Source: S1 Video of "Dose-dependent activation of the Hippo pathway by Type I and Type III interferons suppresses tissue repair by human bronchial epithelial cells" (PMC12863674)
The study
The authors grow primary human bronchial epithelial cells (HBEC, from healthy adult donors) as a confluent layer, make a standard straight scratch in it, and test whether interferons, antiviral signalling proteins, affect how the cells repair the gap.

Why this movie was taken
It is the untreated (mock, no interferon lambda 1) condition of the time-lapse scratch test; a companion movie shows cells given interferon lambda 1. The cells are on a collagen-coated glass dish, and the scratch is nominally 300 µm wide. Single panel, transmitted light (DIC optics, VivaView incubator microscope, 37 °C, 5% CO2), greyscale, with no fluorescent marker. One image every 15 min for 48 h; the clock at upper right reads 00h00m to 48h00m. Scale bar 100 µm. The caption gives 0.549 µm per pixel, but this does not match the printed bar at this file's frame size, so use the bar.

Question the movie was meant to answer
What do the cells bordering the scratch do over 48 h without added interferon, and how does the cell-free area change with time?

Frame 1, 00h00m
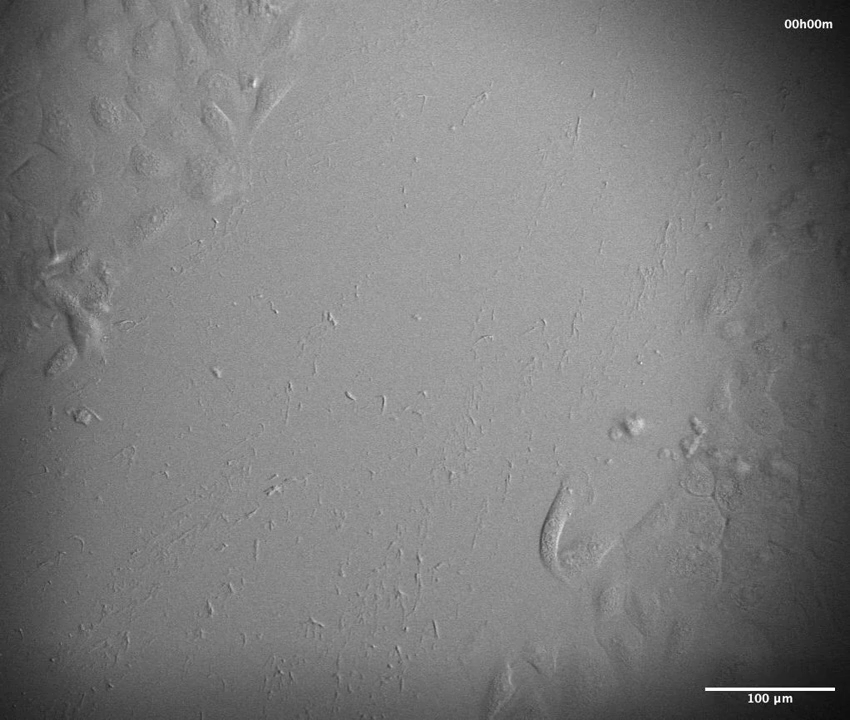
Bronchial epithelial cells line the conducting airways as a barrier, and when part of that sheet is lost, the surviving neighbours must cover the bare matrix again. In other epithelia, losing neighbours on one side releases contact restraint. Border cells then polarise toward the gap, extend Rac- and actin-driven lamellipodia, grip the matrix through integrins and pull followers along by cadherin junctions, while EGFR and ERK signalling sustains migration and division adds cells later. This untreated culture sets the baseline repair against which interferon lambda, which may slow migration or proliferation, will be compared. Without a label, only cell shape, movement and coverage can be read.

The layer is freshly wounded and repair has not visibly begun. Two sheets of flattened cells with granular nuclear regions face each other across a diagonal gap, roughly 350–400 µm wide by the bar. The borders are ragged, and no broad lamellipodia are clear along them. Some edge cells are tapered or bunched, probably pulled by the scratch, and one elongated, curved cell projects from the lower-right sheet. Rounded bodies near that margin are probably damaged or detached cells. Short streaks across the gap, many aligned with it, are probably torn cell remnants or scored collagen, so the migrating cells may meet an altered substrate.

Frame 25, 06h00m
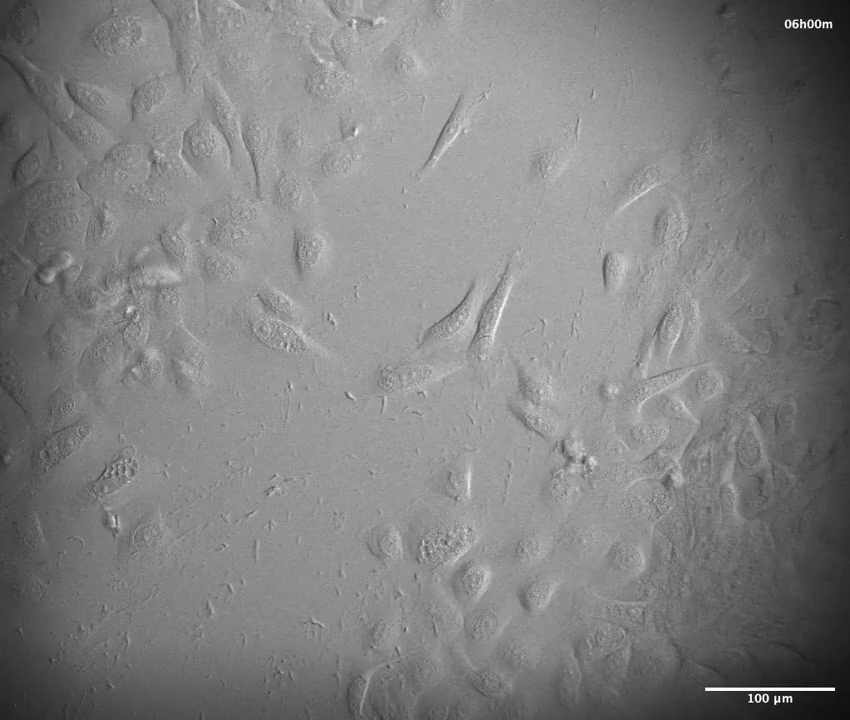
The wounded layer has switched from holding its borders to active migration from both sides. The edges barely moved for about two hours, probably while cells repaired damage, rebuilt adhesions and polarised, then accelerated from about 3 h. The bunched left-hand edge cells loosened and spread; leading cells are now up to about 200 µm beyond the original left margin and 150 µm beyond the right, and the open area has roughly halved.

The bronchial cells advance as a loose stream rather than an intact sheet. Several separated, spindle-shaped cells occupy mid-gap and nearly bridge the fronts, while bare substrate remains at the lower left and upper centre. This suggests weakened cell-cell contacts and strong matrix traction, perhaps a partial mesenchymal-like state, though shape alone cannot prove it.

The streaked substrate does not stop them: cells cross it, and some streaks disappear, favouring removable remnants over scored collagen. Two coarsely vacuolated cells may be ingesting debris or stressed. Migration and spreading dominate this closure, but division has begun behind the edge: in the left sheet a cell becomes a smooth sphere by 5h00m and splits into two bodies by 5h15m, still round at 6h00m.

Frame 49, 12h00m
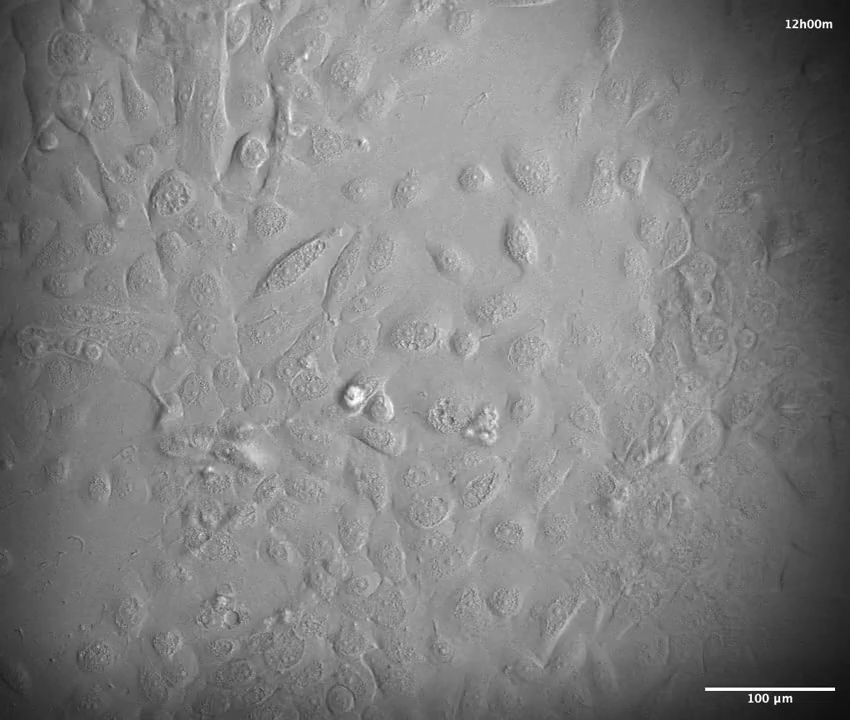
The bronchial cells have covered most of the wound, and the two fronts now meet across its centre. The early bridge did not hold: between 6 and 8 h the mid-gap spindle cells moved along the gap and rejoined other cells, leaving the centre open. The lasting closure came after about 8 h, as many cells advanced from both sides; by 12 h roughly an eighth of the field is still open, mostly at the lower left and upper centre.

Division already accompanies this migration. In the right-hand sheet a cell rounds by 6h30m, splits by 7h00m and its daughters flatten within about 30 min. A spread cell inside the wound rounds at 8h30m and splits by 9h00m, two more cells split by 9h30m, and another by 10h45m, its daughters spreading again by 11h45m. The 9h00m sisters instead stay bright and round beside a coarsely vacuolated cell for about 3 h, so some daughters are slow to re-adhere or are dying.

Most cells in the centre are now oval and spread, with few spindles, probably because new neighbours weaken the directional cue to migrate and allow junctions to re-form. Cytoplasm between the widely spaced nuclei is hard to tell from bare substrate in DIC. Streaks vanish where cells have passed, further supporting removable debris.

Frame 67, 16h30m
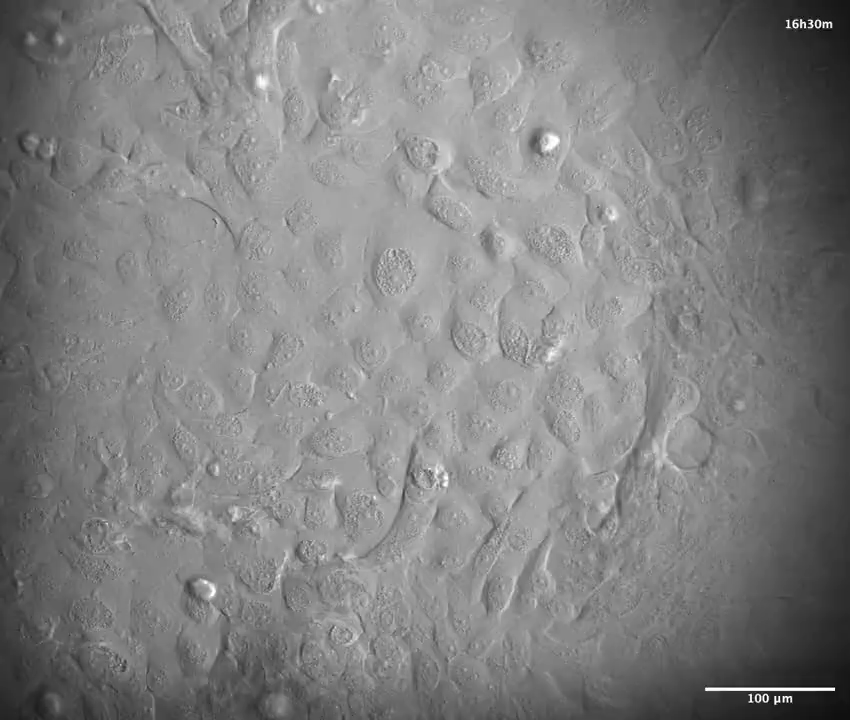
The bronchial cells have finished closing the gap in this field and are turning from covering matrix to packing into a sheet. Incoming cells filled the lower-left patch by about 14h30m, where its streaks also disappeared, and the upper-centre patch last, by about 15h30m. The former wound now holds more closely spaced cells with polygonal outlines, suggesting that junctions are re-forming, though DIC cannot prove a seal.

Migration continues without a free edge: a large spindle cell rounded into a broad oval between about 14 and 15 h, then changed course. Crowding and new contacts probably override its earlier polarity. One bright rounded body, probably a sister from the 9h00m division that never re-spread, travelled roughly 250 µm across the wound, faster than the cells around it, so it is probably loose or carried on top.

Immigration explains most of the added density, but division goes on contributing. Two smooth spheres, at the lower left and far left, each become a close pair within 45 min; the lower-left one elongates before it splits, as a cell in anaphase does. Neither pair has flattened yet, so the daughters' survival is open.

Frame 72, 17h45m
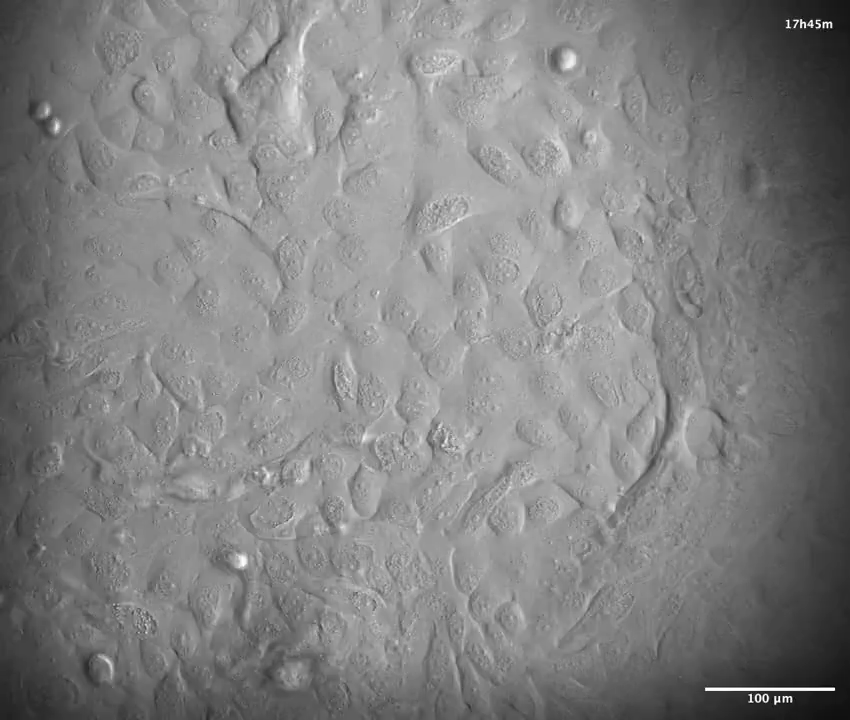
The closed bronchial layer is still flowing rather than settling: no bare gap has reopened, yet most cells within and below the former wound shift together toward the upper right. Losing the free edge has removed neither motility nor polarity. The large oval granular cell spreads a broad, thin lamella and moves about 60 µm in 75 min, while a cell ahead travels similarly far. Such speeds suggest junctions still loose enough for neighbours to slide past one another.

The elongated cells along the right side lag, and by 17h45m form a sharper, bowed band with tightly packed cells behind it. Probably the flow presses against this slower band, though contraction within it could also contribute.

The curved spindle cell in the lower centre draws in its long tail between about 16h45m and 17h30m, probably by releasing rear adhesions.

The bright pair at the far left, which split from one sphere by 16h15m, overlaps into a single outline at 17h15m, then looks double again. Its members have not re-spread and are only loosely held, so they may be sisters slow to re-adhere or a dying pair.

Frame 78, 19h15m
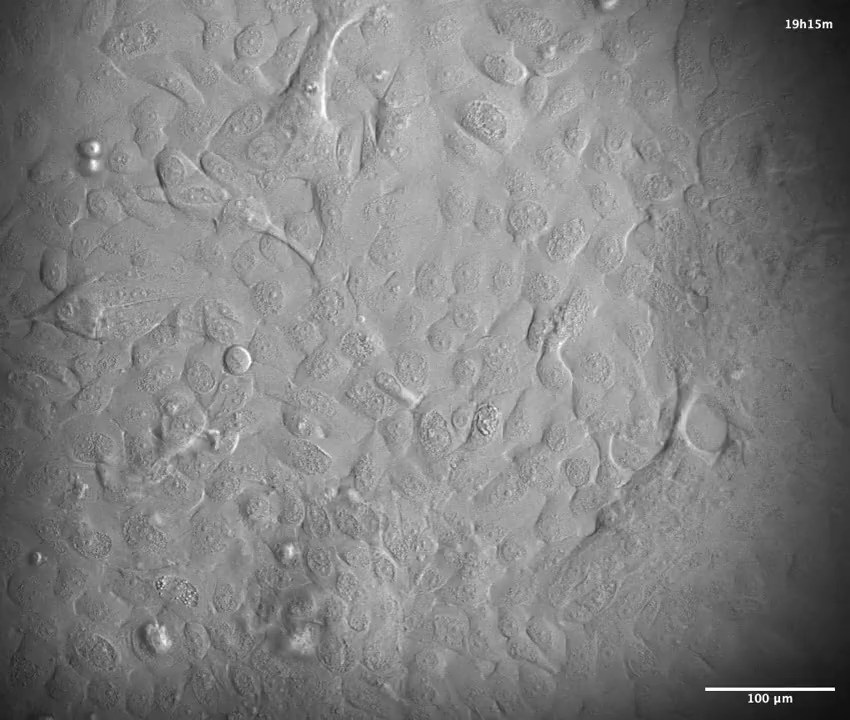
The closed bronchial layer keeps flowing while it packs, and another cell appears to be entering division. On the left of the former wound, a spread cell rounds up between 18h45m and 19h00m and stays a smooth sphere about 20 µm across. That speed and outline fit mitotic rounding, but no daughters have appeared. The lower-left rounded cell instead elongates over about an hour, then turns lumpy by 19h15m, so it could be dividing or dying.

The large granular cell travels about 80 µm toward the upper right but loses its broad lamella, becoming a compact oval, probably as neighbours crowd it. Migration can therefore persist without an obvious large lamella.

The upper part of the bowed band fades as adjoining cells rearrange, while its lower end stays beside a nearly stationary ring-like structure. Tension there may be relaxing unevenly around an anchored region. The bright left-hand pair still merges and separates by turns, so its members remain rounded and weakly attached three hours after they split.

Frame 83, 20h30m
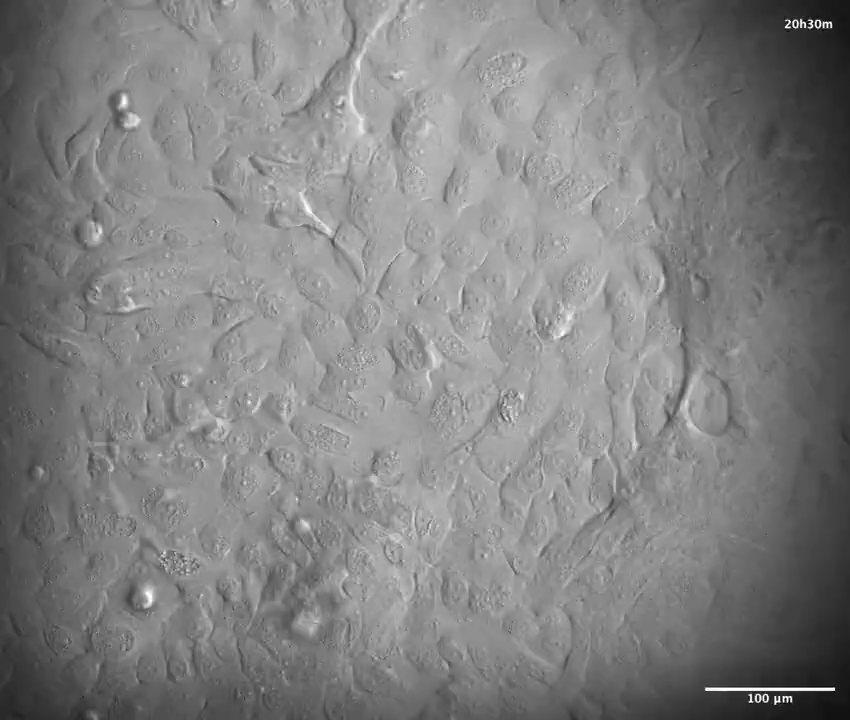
The closed bronchial layer is clearly adding cells by division. The sphere on the left of the former wound has pinched in two by 19h30m, forms two matching round daughters by 19h45m and loses both bright outlines by 20h00m, probably as the daughters flatten back into the sheet. Rounding, cleavage and re-spreading fit in about an hour. Actomyosin probably stiffens the cell, then a contractile ring splits it. A second cell farther left, spread at 19h30m, is a sphere by 19h45m and shows a central line by 20h30m that looks like a metaphase plate, so it is probably about to cleave. Such divisions now add density to cover that migration, with some earlier divisions, already achieved.

The lower-left body instead becomes a smooth sphere by 19h30m and yields no daughters within an hour, so it is more likely dying or loose.

The flow toward the upper right persists at close to its earlier pace across the layer, although the large granular cell moves only about 40 µm, half its earlier distance. The upper bowed band sharpens again beside the nearly fixed ring, so compression or contraction there has probably returned.

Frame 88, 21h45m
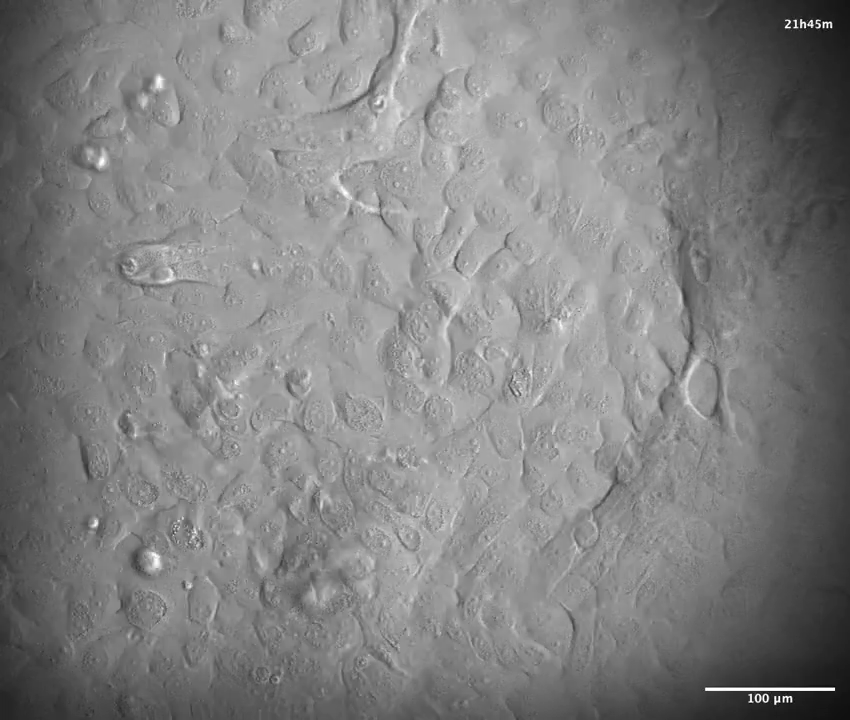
The closed bronchial layer is now compacting unevenly as it flows. A granular cell in mid-layer moves about 40 µm toward the upper right, while the coarsely vacuolated cell ahead shifts only about 20 µm, so the distance between them shrinks by roughly a quarter. Between them and farther up, cells elongate and line up side by side. The slower band ahead probably resists the flow; its lower arm sharpens and the ring beside it narrows, consistent with compression or local contraction.

Near the top, a taut strand swings and bends into a hook while the cells below rearrange, suggesting shifting tension between cells.

The sphere with the central line splits into two matched bodies by 20h45m, so a cell that was spread in the sheet an hour before has completed cleavage. Its daughters stay bright and rounded for the next hour, turning as they travel about 45 µm together, whereas the earlier daughters flattened within 15–30 min. Re-adhesion therefore varies between daughters, and whether these two survive is open. The lower-left sphere still yields no daughters.

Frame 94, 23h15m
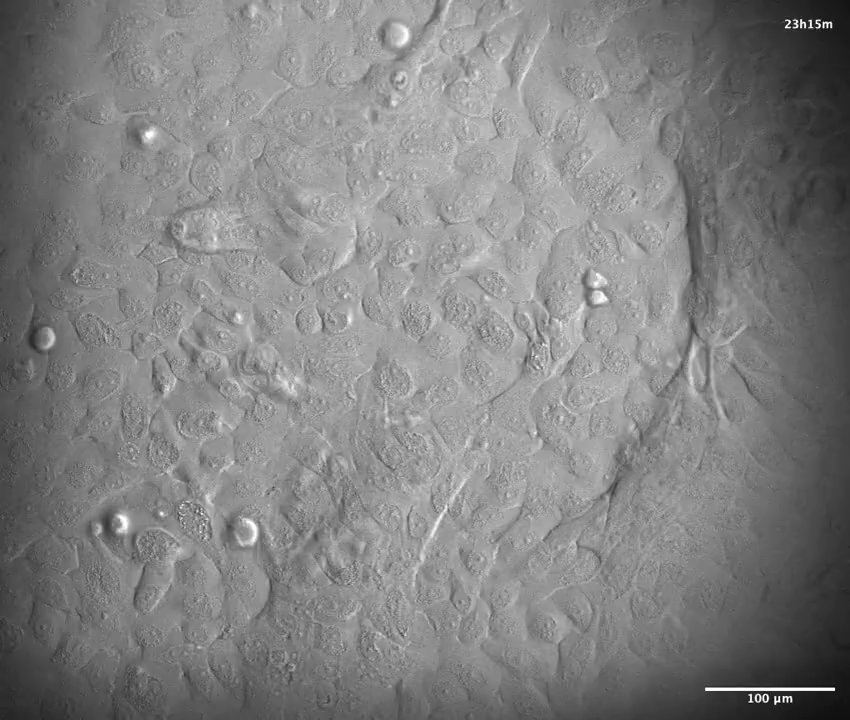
The closed bronchial layer is still compacting and gains another division near the bowed band. A cell there rounds by 22h15m, pinches at 22h45m and forms two matched bodies by 23h00m, keeping its place among neighbours. Re-spreading is not yet visible. Other bright spheres farther left appear suddenly and stay undivided for 45–75 min; one moves about 75 µm downward, against the flow, so it is probably loose on top. Counting spheres alone would overstate proliferation.

The mid-layer granular cell moves about 40 µm toward the upper right, hardly slower than before, and closes slightly on the coarsely vacuolated cell ahead. The ring collapses into a slit, ridges fan out beyond it, and the upper band becomes a smoother arc, consistent with rising compression or contraction against an anchor. Near the top, the hooked strand loses its lower end by about 22h30m, probably releasing local tension as polygonal cells fill in.

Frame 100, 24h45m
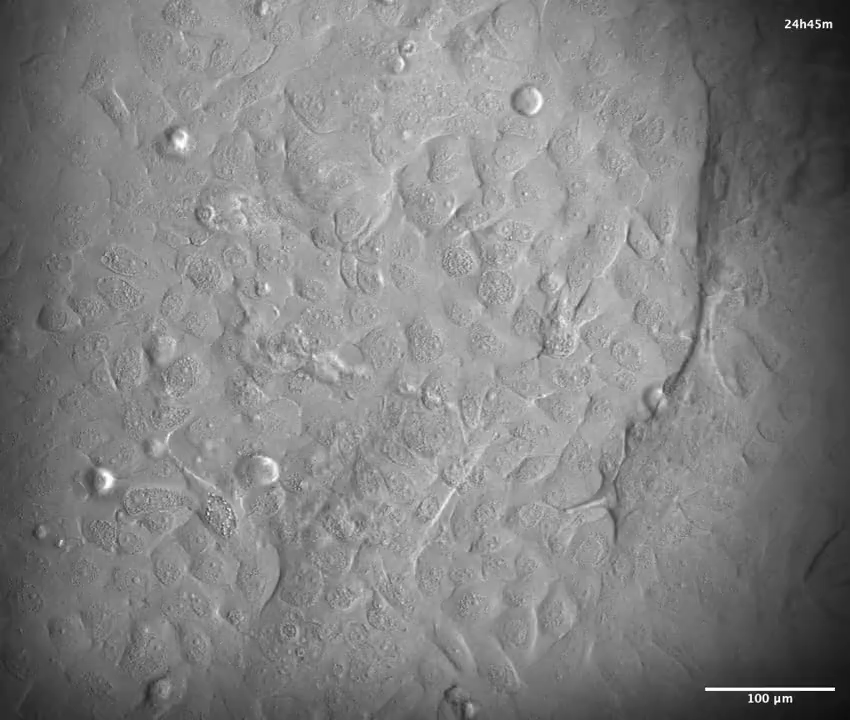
The closed bronchial layer keeps flowing as a group, and its slow right-hand margin is remodelling under load. Several mid-layer cells, including two lying side by side, move about 40–45 µm toward the upper right in 90 min, roughly the earlier pace, and no bare gap reopens.

The upper arm of the bowed band shifts slightly outward and straightens, the slit beside it becomes a taut strand, and the lower arm kinks and gains a branch from about 24h. Probably the flow pulls on a few remaining anchors, though actomyosin contraction could look similar. At lower left, a coarsely vacuolated cell stretches into a spindle with a thin process by 24h30m, showing that cells remain motile.

The pair that cleaved beside the band travels about 90 µm across its neighbours by 23h45m, then lodges against the band without re-spreading. These daughters have probably failed to re-adhere, so a completed cleavage need not add a cell to the sheet. A sphere appears near the top at 24h15m and drifts roughly with the flow, so it could be mitotic, but it has not divided.

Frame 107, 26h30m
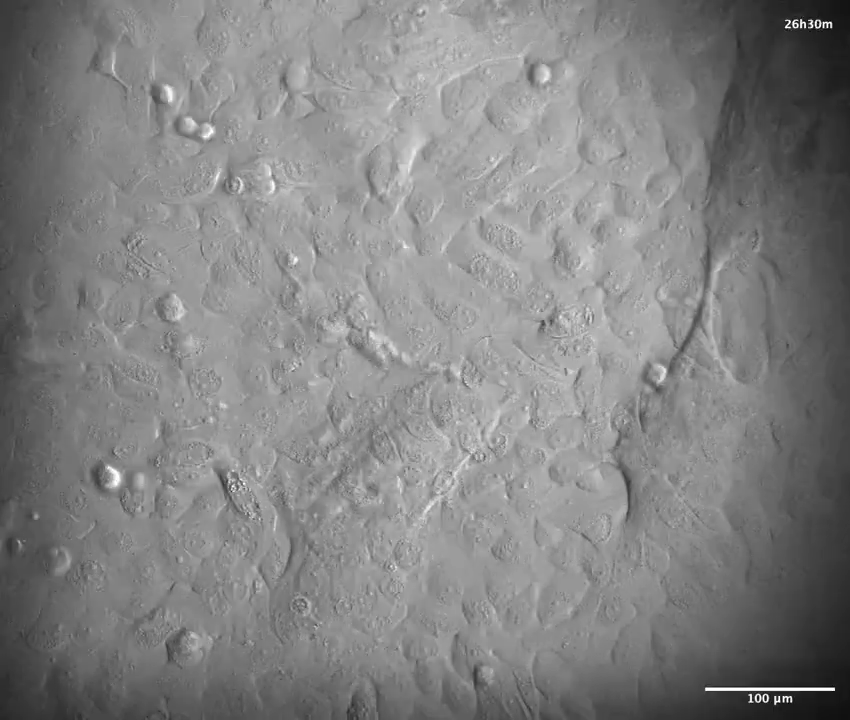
The closed bronchial layer gains another clear division, while its loaded margin partly relaxes. The sphere near the top becomes two matched bodies by 25h00m, about 45 min after it appeared. The daughters stay round together for at least an hour, then one dims from about 26h15m while the other stays bright. The dimmer one may be starting to re-spread or may only have shifted in focus.

The flow continues unevenly and begins to ease. A granular mid-layer cell moves roughly 35–40 µm, whereas the coarsely vacuolated cell ahead advances only about 10 µm, losing its fan of ridges and becoming compact by 26h00m. At the bowed band, the side branch thins and disappears after 25h30m, the kinked lower arm becomes a smooth arc, and the upper arm blurs, but the middle strand stays taut. Probably some anchors released and load shifted to those remaining. No bare gap reopens.

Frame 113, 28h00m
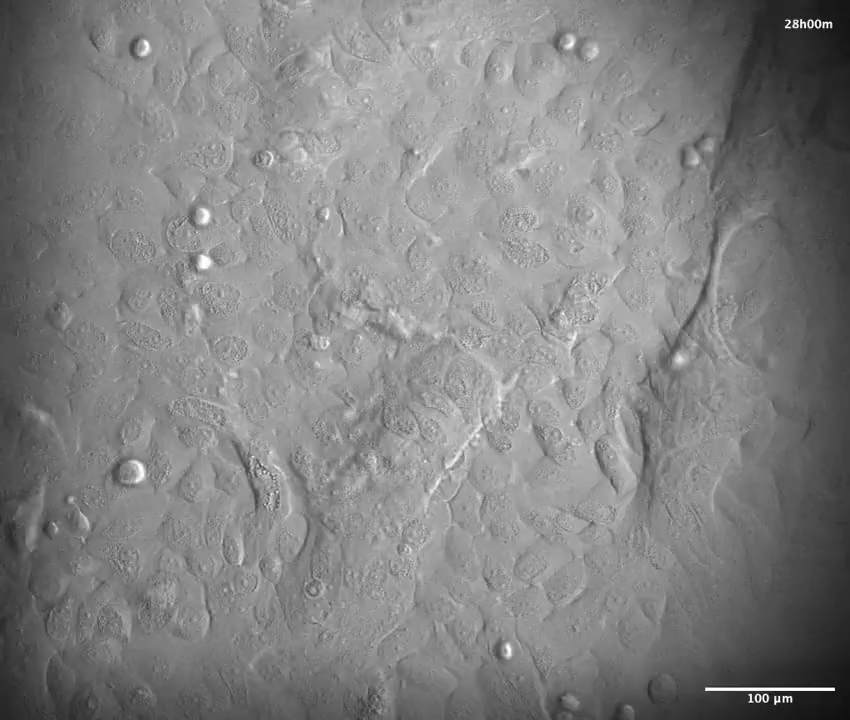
The closed bronchial layer gains another division while its collective flow stays slower than it was before 25 h. Beside the upper bowed band, a rounded cell appears by 26h45m and becomes two matched bodies by 27h30m. They keep their place among neighbours through 28h00m but have not re-spread. By contrast, two bright spheres farther left drift down against the flow, one by about 100 µm in 30 min. They reached that area separately, so their closeness is not evidence of cleavage. Near the top, both sisters of the 25h00m division are distinctly round at 28h00m, three hours after they split, so re-adhesion there is slow or failing.

The paired granular cells advance only about 25 µm and the coarsely vacuolated cell ahead about 20 µm, stretching along the flow. In mid-layer, a packed group gains a sharper, ridged front, probably from crowding or local overlap. The lower band loses its smooth arc as spindle cells align beside it, while the middle strand stays taut, suggesting that load is being redistributed rather than fully released.

